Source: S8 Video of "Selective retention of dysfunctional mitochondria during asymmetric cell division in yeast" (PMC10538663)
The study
The authors use a matrix-targeted enzyme, D-amino acid oxidase (Su9-DAO), to make hydrogen peroxide inside yeast mitochondria, and test how this affects passage of mitochondria from mother cell to bud. The enzyme makes peroxide with D-alanine but not with L-alanine.

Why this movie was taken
It is the unstressed control (100 mM L-alanine) for an assay that follows two mitochondrial populations in one dividing cell. Haploid Δdnm1 Δfzo1 Saccharomyces cerevisiae, whose mitochondria can neither divide nor fuse, were preloaded with Su9-DAO plus matrix GFP (green) or matrix ERFP only (magenta). Glucose stopped synthesis of these proteins, and the cells were mated to give diploids. Colour therefore reports which parent a mitochondrion came from, not its health. Fluorescence images are deconvolved z stacks (0.5 µm steps), taken every 3 min for 120 min at 30°C. Grey DIC (transmitted-light) images were taken at the beginning and end. Playback is 2 time points per second; many file frames are repeats. Scale not stated.

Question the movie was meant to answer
Without induced peroxide production, where do green and magenta mitochondria go as a diploid cell buds?

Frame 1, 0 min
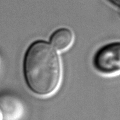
A diploid yeast cell is partway through building a daughter and must supply it with mitochondria, which cannot be made from scratch. From other work, the motor Myo2, linked to mitochondria by Mmr1 and Ypt11, pulls them along actin cables through the neck, while cortical tethers such as Num1 hold others back in the mother. Normally, fusion would blend the two parents' matrix contents. Without Fzo1 and Dnm1, mitochondria neither fuse nor divide, so those carrying GFP and Su9-DAO should stay distinct from those carrying ERFP, and with synthesis shut off each label marks parental origin. L-alanine is not a DAO substrate, so this control asks how the two populations are shared when the enzyme is present but makes no peroxide.

The bud is already well established: a rounded outgrowth, a little over half the mother's width, joined to her by a narrow neck. The cell is therefore past bud emergence, probably in S or G2, and mitochondrial transport may already have begun. The mother is a smooth oval without a fresh zygote's waist, so she probably budded from a zygote. DIC contrast, which comes from refractive-index gradients, shows some cytoplasmic texture but cannot identify mitochondria, so their starting distribution is still unknown.

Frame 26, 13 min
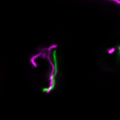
The mother's mitochondria are already lined up for delivery: both parental populations run along the mother-bud axis, from the pole opposite the bud up to the neck. This is the first fluorescence stack, so biologically it is 0 min of the series; the frame label also counts the held DIC still. Later times are stack times, 3 min apart. Set against the DIC outline, the leading end of an ERFP tubule lies just inside the bud, while the GFP (Su9-DAO) tubule stops just short of the neck on the mother side. The rest of the bud has no detectable label, so inheritance of these preloaded mitochondria is at most beginning.

The ERFP tubule is thin midway and thicker toward both ends, as expected if Myo2 pulls it budward while a tether holds the far end. In other work, anchorage at this mother tip depends mainly on Mfb1, with a minor role for the cortical tether Num1 (PMC4742906). Another ERFP arm reaches the mother's opposite side, and without Dnm1 it may still be connected to the leading part. The labels overlap near the distal pole but separate toward the bud, fitting closely bundled, unfused tubules.

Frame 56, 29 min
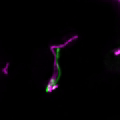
The bud has now clearly received its first lasting labelled mitochondrion: by 3 min (stack time, the very next stack) the leading ERFP tubule had pushed well past the neck. Its tip then bent and shifted within the bud before stretching deeper, while the tubule stayed continuous back into the mother. That rapid advance followed by holding fits Myo2 transport and then probably retention in the bud, though neither motor nor tether is visible.

The GFP (Su9-DAO) tubule also entered, but only briefly. From 6 to 12 min its tip advanced beside the ERFP tubule into roughly the near third of the bud, carrying about a tenth of the GFP signal; it was back at the neck at 15 min and on the mother side by 18 min, as if the pull was lost or outweighed by the anchored rear. Without peroxide production, and in one cell, this could simply be chance.

In the mother, the side ERFP arm, which looked connected to the leading tubule at 3 min, swung to the distal pole. Both populations are now clustered there, perhaps held mainly by Mfb1, with help from Num1.

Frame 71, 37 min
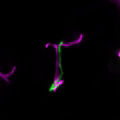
The two parental populations remain unequally placed: an ERFP mitochondrion holds its position in the bud, while the GFP (Su9-DAO) tubule tries the neck again. By 21 min (stack time) the GFP tip had bent budward beside the ERFP tubule. It straightened at 24 min, then by 27 min edged past the ERFP tubule to the neck or just inside the bud, with its shaft thinned behind it. That fits renewed Myo2 pull against a rear still held at the mother's distal pole, where both populations remain clustered. Whether this visit will last is unclear, since the earlier entry at 6–12 min did not.

In the bud, the ERFP tip curled by 21 min, then re-extended by 24–27 min, probably following actin cables or the cortex.

On the mother side of the neck, the ERFP bend loosened into a loop and then an arm with a free end, leaving a T shape. My earlier claim of one continuous tubule is therefore uncertain: this could be a branch, or separate mitochondria lying together. Without Dnm1, fission is an unlikely explanation.

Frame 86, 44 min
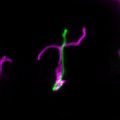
The GFP (Su9-DAO) tubule has now entered the bud again and gone deep, so both parental populations are represented in the daughter. At 30 min (stack time) its tip bent sideways along the ERFP tubule at the neck. By 33 min it had swung free and pushed further into the bud, and it advanced again by 36 min with a swollen tip. By then nearly a quarter of the GFP signal, and about a quarter of the ERFP signal, lay beyond the neck. The GFP tubule still reaches back to the mother's distal pole, and its bowed shaft straightened as the tip advanced, as expected if Myo2 pulls against an anchored rear. Without peroxide, carrying the enzyme does not bar entry, which supports reading the earlier withdrawal as chance.

The ERFP mitochondrion in the bud holds its place and extends slightly. On the mother side, the free ERFP arm lengthened into an arc leading back from the neck, probably along her cortex, so not all movement is budward. Its driver is unknown.

Several ERFP strands splay apart near the distal pole, favouring multiple bundled tubules over one continuous mitochondrion.

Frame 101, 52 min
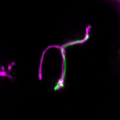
The daughter is securing its second parental population. The GFP (Su9-DAO) tubule shortened slightly and curled at 39 min (stack time), then by 42 min swung alongside the ERFP tubule, and by 45 min it had extended to the bend near that tubule's tip. Following the same route suggests a shared actin cable or stretch of bud cortex, with Myo2 probably pulling again after a brief loss of hold. Without Fzo1, the merged signal means close apposition, not mixed contents. About 30% of each label now lies in the bud. The rear of the GFP population stays at the mother's distal pole, so tethering and budward pull still coexist.

In the mother, the free ERFP arm changed little until 42 min, then lengthened by about 60% within one 3-min interval, running from the neck back toward the distal pole. Meanwhile the splayed ERFP strands near that pole gathered into a thinner bundle. One explanation is that a tubule slid up to the neck and turned back along the cortex, perhaps carried by retrograde actin cable flow, recovering mitochondria for the mother. Stretching is also possible.

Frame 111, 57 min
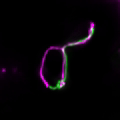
Both parental populations are now settled deep in the daughter, while the mother spreads hers around her own edge. In the bud, the GFP (Su9-DAO) tubule rounded the bend by 48 min (stack time) and nearly reached the ERFP tip by 51 min, as the hooked ERFP end straightened. About a third of each label's signal now lies in the bud. This fits continued Myo2 pull, and carrying the inactive enzyme still brings no obvious disadvantage.

In the mother, the free ERFP arm lengthened quickly by 48 min, curving round to the GFP cluster at the distal pole. By 51 min its end had drawn back slightly, and a thin GFP tubule had reached out from the cluster almost to meet it. The two tubules nearly close a ring that probably traces the mother's cortex. Cortical actin cables or tethers could guide both, or the retreating ERFP end could have dragged the GFP tubule by contact. Without Fzo1, meeting should not mean fusion.

The arm stays thin near the neck, so stretching remains as plausible as sliding.

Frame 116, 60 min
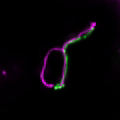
The daughter keeps both parental populations, but their tubules are taking separate paths between neck and tip. By 54 min (stack time) the bend they shared had straightened and opened: the ERFP tubule cuts a more direct line while the GFP (Su9-DAO) tubule bows alongside it. Both leading ends stay deep in the bud, the ERFP end now a compact knob. Ends that hold while the shafts shift suggest anchoring near the bud tip, perhaps with tension taking up slack. The GFP shaft looks beaded, with a faint gap. Without Dnm1, local thinning is likelier than division, though a break cannot be excluded.

In the mother, the ERFP arm advanced again along the distal pole as the thin GFP tubule withdrew into its cluster. Their ends stayed almost touching, so the meeting point shifted with a sharp label boundary, as expected without Fzo1. This reciprocal movement fits contact or adhesion between the ends, but independent movement along the same cortex remains possible.

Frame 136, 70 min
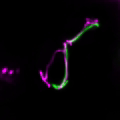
The mother and daughter still share mitochondria through the neck, but the tubules there are changing, perhaps as the neck begins to close. Until 63 min (stack time) both labels passed smoothly round the neck. By 66 min the ERFP tubule has a blunt, kinked end on the mother side and short ends splaying just beyond it on the bud side, and the GFP (Su9-DAO) tubule has dimmed at the same place to about half its earlier brightness. Neither label shows a clear gap, so severing is not yet established. Constriction by the cytokinetic ring could pinch unfused tubules together at one site; local thinning under tension is also possible, and no ring or septum is visible. Both cells contain both parental populations, with about a third of each label in the daughter.

In the daughter, the GFP gap closed by 57 min, supporting local thinning over a break. The compact ERFP knob opened into several arms near the GFP tip, perhaps spreading along the cortex.

In the mother, the ERFP arm's shaft pulled inward by 57 min and dimmed while its far end thickened and forked near the cortex. That favours stretching, with matrix gathering at a held end. The GFP cluster spread into a crescent at the distal pole.

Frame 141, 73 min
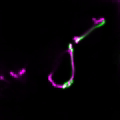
The mother and daughter have now parted their shared mitochondria at the neck, each keeping both parental populations. Between the 66- and 69-min stacks both GFP (Su9-DAO) and ERFP lost their bridge, leaving a clear gap where signal falls almost to background. With Dnm1 absent, loss of two unfused populations at one place within one interval fits cutting by the contractile ring and septum better than mitochondrial fission. Snapping under tension, or withdrawal of separate tubules, is also possible, and septation is not visible. The ends lie close to the gap instead of recoiling far, which favours cytokinesis.

On both sides, GFP and ERFP tubules have thickened together at the neck-facing ends: the splayed daughter ends compacted into a knob, and GFP now reaches the mother's tip. In the daughter the shaft behind is thin, and GFP in the mother is concentrated at the two ends. In other work, actin and Myo2 redirect to the neck late in division, so they may be drawing mitochondria there from both sides; matrix flowing into held ends is an alternative.

In the mother, the ERFP arm's shaft has almost vanished, while its far end lost its fork and extended along the distal pole to touch the GFP cluster, which compacted. Further stretching fits, but the shaft may have broken.

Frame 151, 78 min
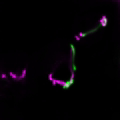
Mother and daughter stay separate and each keeps both parental populations, but mitochondria are now leaving the neck. In the mother, ERFP drained from most of the neck-side shaft by 72 min (stack time) and remains mainly at the distal pole. GFP (Su9-DAO) first compacted into a short rod near the neck, with a faint thread behind it, then by 75 min extended back through much of the mother to a rounded end short of the GFP cluster. Release of a stretched tubule, or matrix flowing back into a thin one, could explain this; the end may be free, but a faint link is possible.

In the daughter, the neck-facing ERFP knob opened by 72 min and appears as two bodies by 75 min, while the tip mitochondria gathered into a ring. A thin GFP shaft still spans between them. Without Dnm1, the ERFP bodies are likelier separate or faintly joined than newly divided. She holds about a third of each label.

The labels' diverging movements weaken my suggestion that Myo2 was steadily drawing both populations to the neck.

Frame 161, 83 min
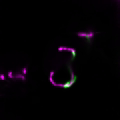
The daughter has probably come loose from the mother and pivoted, as yeast daughters often do abruptly once enzymes digest the septum. Until 78 min (stack time) her mitochondria still spanned her length: the neck-facing ERFP bodies had rejoined and the ring at the tip had opened. By 81 min, one interval later, the tip signal was gone from its place, leaving a blurred ERFP bar with faint GFP (Su9-DAO), while the mother's mitochondria stayed in place. Her faint cell background left its former place too, so the whole daughter moved and collapse of mitochondria inside a stationary cell is unlikely. A tilt partly out of the imaged depth also fits better than true loss of GFP.

In the mother, ERFP returned to the neck-side end by 78 min, then by 81 min extended along the cortex away from the neck, as GFP compacted beside it. Matrix flowing back through the thin shaft could explain this, making the earlier draining reversible. At the distal pole the ERFP arm smoothed into an arc, probably following the cortex. The mother clearly retains both populations.

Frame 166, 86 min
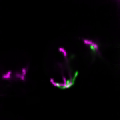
The mother is gathering her GFP (Su9-DAO) mitochondria back at the distal pole, with almost none left near the former neck. By 84 min (stack time) only a faint spot remains there, while GFP at the pole has spread along the cortex in both directions and sent an arm up one side. Retraction of the neck-side tubule, or its matrix flowing back through the thin shaft seen earlier, fits this exchange better than loss of GFP.

ERFP also shortened at the neck-side end and moved off the cortex, but a faint thread now runs from it toward the pole. That favours a stretched tubule over a break, though continuity is not proven. The cortical ERFP arc shortened as a new spur projected inward, so its hold on the cortex is probably only partial.

In the daughter, GFP reappears as a compact body beside the ERFP bar, which has shifted and turned. This supports pivoting over true GFP loss at 81 min, and confirms that she keeps both parental populations.

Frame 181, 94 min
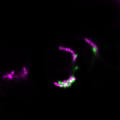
The mother is stretching mitochondria of both origins back toward the former neck, so the gathering of GFP (Su9-DAO) at her distal pole was only temporary. By 87 min (stack time) the GFP arm had become a bright bead just off the pole. By 90 min the bead had dimmed as GFP brightened again near the neck, as expected if matrix moved along a thin, still continuous tubule, though out-of-focus movement could contribute.

The neck-side ERFP shortened to a hook by 87 min, then by 90 min lengthened and visibly joined the shaft leading to the pole, strengthening the case for stretching over breakage. By 93 min it curves along the cortex and meets the GFP tip, while the shaft dims again. Meanwhile the opposite ERFP arc withdrew into the polar cluster, so that cluster remains the main anchorage, perhaps through Mfb1, which other work ties to the mother tip, with help from Num1 (PMC4742906).

In the daughter, GFP spread along the ERFP tubule, then condensed at one end, behaving as a deformable tubule. She still keeps both populations.

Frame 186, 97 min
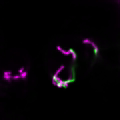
The mother is now spanned by a nearly continuous GFP (Su9-DAO) tubule from her distal pole to the former neck, which strengthens the case for one stretched tubule. The bead seen midway in the previous stack (93 min) has given way to a thin, even shaft. The GFP tip has advanced along the ERFP tubule while the polar end was drawn out to a sharp bend. Pull at the neck side, probably along actin cables, would explain this, with matrix spreading into the shaft.

The neck-side ERFP tubule has buckled inward while its far end stayed put, suggesting that it is held at points rather than along its length. At the pole, the cluster loosened and its bulk shifted away from the GFP shaft, and an ERFP arm re-extended from it. The anchorage is therefore less fixed than I implied. The arm seems to cross the cell interior, but in a projected stack it could follow the upper or lower cortex.

The daughter changed little and keeps both populations.

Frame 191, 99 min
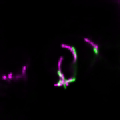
The mother's mitochondria are opening into a ring around her interior as the polar cluster loosens further. By 99 min it has spread into crossing strands. The ERFP arm has swung upright and reaches further toward the former neck, and a GFP (Su9-DAO) segment at its base has shifted the same way. Joint movement of two unfused labels suggests a shared actin cable or simple adhesion between bundled tubules. Short ERFP and GFP ends projecting from the crossing favour several separate tubules over one.

The neck-side ERFP buckle has relaxed into a smooth arc with GFP along its outer edge, probably following the cortex again. Its far end has drawn back slightly this time, so any point attachment there is weaker than I suggested. The long GFP shaft has dimmed while its polar corner thickened, consistent with matrix shifting within a thin, stretched tubule.

In the daughter, the ERFP tubule straightened and GFP stays compact at one end; she still holds both populations.

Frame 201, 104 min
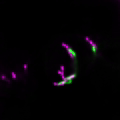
The mother's ring has reopened because the ERFP arm is retracting toward the distal pole. The arm drew back by 102 min and, by 105 min (stack time), had lost roughly 40% of its length and ended in a fork. Loss of a cable attachment, followed by recoil or folding, would explain this; without Dnm1, the fork is likelier a folded tip or two bundled tubules parting than division. GFP (Su9-DAO) left the arm's base before most of the arm had collapsed, so the joint movement I noted at 99 min reflected a brief contact or shared track, not stable adhesion.

The crossing strands at the pole have aligned into one bundle of both labels, and a protruding GFP end lengthened, then curled back against it. Near the former neck, the ERFP arc straightened as GFP shifted along it. The faint GFP shaft still spans between the two groups, supporting continuity.

In the daughter, the labels briefly overlapped more, then partly separated again; she keeps both populations.

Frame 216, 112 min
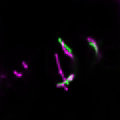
The mother's polar mitochondria are reaching toward the former neck again, so the collapse of the ERFP arm was reversible. By 108 min (stack time) the arm had splayed into two limbs. By 111 min it was one straight tubule, and by 114 min it had lengthened by well over half. A folded tubule pulled open along an actin cable would explain this, though rebundling of two tubules remains possible. Its base now crosses the polar bundle, where a short ERFP end projects from the other side, so sliding may contribute along with stretching. A similar end projected at 108 min but was not seen at 111 min.

Near the former neck, GFP (Su9-DAO) slipped past its ERFP partner: it parted from it by 108 min, drew level with its tip by 111 min, and leads at 114 min. Unfused tubules can therefore share a track yet move independently. The GFP shaft to the pole is now barely detectable, leaving its continuity uncertain.

In the daughter, the compact GFP spread along the ERFP tubule by 114 min. Both cells keep both parental populations.

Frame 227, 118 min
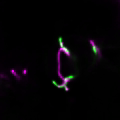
The mother's mitochondria now bridge her two groups on both sides. By 117 min (stack time) the ERFP arm had extended from the polar bundle to the neck-side ERFP tubule, losing its bead and becoming thin and even. That fits stretching along an actin cable, with matrix spreading into the shaft, although sliding could contribute. Its slight wave straightened by 120 min, the last stack, as if both ends were held and slack was taken up. Because both partners carry ERFP, the label cannot separate contact from continuity, but without Fzo1 contact is likelier than fusion.

Opposite the arm, the GFP (Su9-DAO) shaft remains faintly traceable between the groups, supporting its continuity. At the pole, the compact bundle opened: GFP extended toward this shaft and, on the other side, curled up as a thin end, probably along the cortex. The short end projecting from the bundle, ERFP only until 117 min, carried both labels by 120 min.

In the daughter, the ERFP tubule straightened as GFP condensed again midway along it. Both cells still keep both parental populations, as expected if inactive enzyme does not exclude its carriers.

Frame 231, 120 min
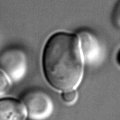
The mother has started another division, with a small new bud at her distal pole, opposite the old neck. That fits the bipolar budding of diploids and confirms she stayed healthy enough to cycle again with inactive Su9-DAO. The bud is already about 40% of her width, so it probably emerged well before now, unseen without DIC, yet the neck break lies only about 51–54 min back.

This changes how I read the distal pole: late on, it was not only an anchorage but a new site of polarized growth. Actin cables now probably converge there, which may explain some of the cluster's recent rearrangement. Against this outline, the short end carrying both labels at 120 min lay at the new neck or just short of it, perhaps being drawn in by Myo2; briefer ends had pointed to the same place at 102 min (GFP) and 108 min (ERFP). Beyond it, a very faint ERFP spot lay inside the bud outline in that last stack only, so its inheritance remains open.

The first daughter lies out of focus against the mother's side, supporting the pivot and tilt inferred at 81 min. She has no visible bud, as expected from the longer G1 of daughters, though one out of focus could be missed.

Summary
Budding yeast must deliver mitochondria to each bud while keeping some in the mother. From other work, Myo2 pulls them along actin cables while tethers such as Num1, and Mfb1 at the mother tip (PMC4742906), hold others back; none is visible here. Without Dnm1 and Fzo1, the two parental populations stayed distinct while behaving as stretchable tubules. Times here are stack times: one stack every 3 min, starting after the held DIC still. At 0 min both populations lay along the mother-bud axis. An ERFP tubule was well inside the bud by 3 min. GFP (Su9-DAO) entered briefly at 6–12 min, withdrew by 15–18 min, tried again, and was deep in the bud by 33–36 min. Both populations also remained at the mother's distal pole. Both labels lost their bridge through the neck between 66 and 69 min, probably at cytokinesis, and by 81 min the daughter had probably pivoted against her mother. The mother's mitochondria then repeatedly stretched, retracted and spread around her interior. By the end she had a new bud at the distal pole, so she was healthy enough to cycle again.

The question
Both populations go to both cells. ERFP entered first, but GFP (Su9-DAO) followed for good (33–45 min), and after the break at the neck each cell held both, as they still did at 120 min. From 45 to 78 min the bud held similar shares of the two: roughly 30–40% of the projected brightness of each label. The daughter's signal fell after 81 min for both labels (to 18–19% at 120 min), with GFP recovering from a near loss at 81 min, as expected if she tilted out of focus. The movie answers clearly where the labels went, and in this one cell the final shares look about equal, though projected brightness is only a rough measure of amount. Entry order could be chance. In the companion D-alanine movie, GFP stayed on the mother side while ERFP entered the bud, but one cell each cannot establish the effect of peroxide; that needs many cells. Inheritance by the second bud is unknown.

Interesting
1. Both populations reached the distal pole at 0 min and soon clustered there, and the next bud grew at that pole. From 102 min short mitochondrial ends pointed at the new bud site. The pole may serve first as an anchorage and later as a source for the new bud, or the overlap may be coincidence. Confidence is low. Imaging Mfb1, Num1, a Cdc42 reporter and actin together, and repeating in mfb1Δ and num1Δ cells, would test it.

2. Label drained from and refilled thin shafts (72–96 min), suggesting that matrix moves within continuous tubules, so apparent gaps need not be breaks. Confidence is moderate, because focus changes could contribute. An outer-membrane marker with photoactivated matrix protein would separate flow from breakage.

3. Two unfused populations parted at the neck within one 3-min interval without Dnm1 (66–69 min). Cytokinesis may sever mitochondria, which must then reseal. Confidence is moderate; snapping under tension, or separate tubules withdrawing to either side, remains possible. Fast imaging with Myo1 and septum markers, electron microscopy, and delaying ring or septum closure would test this.

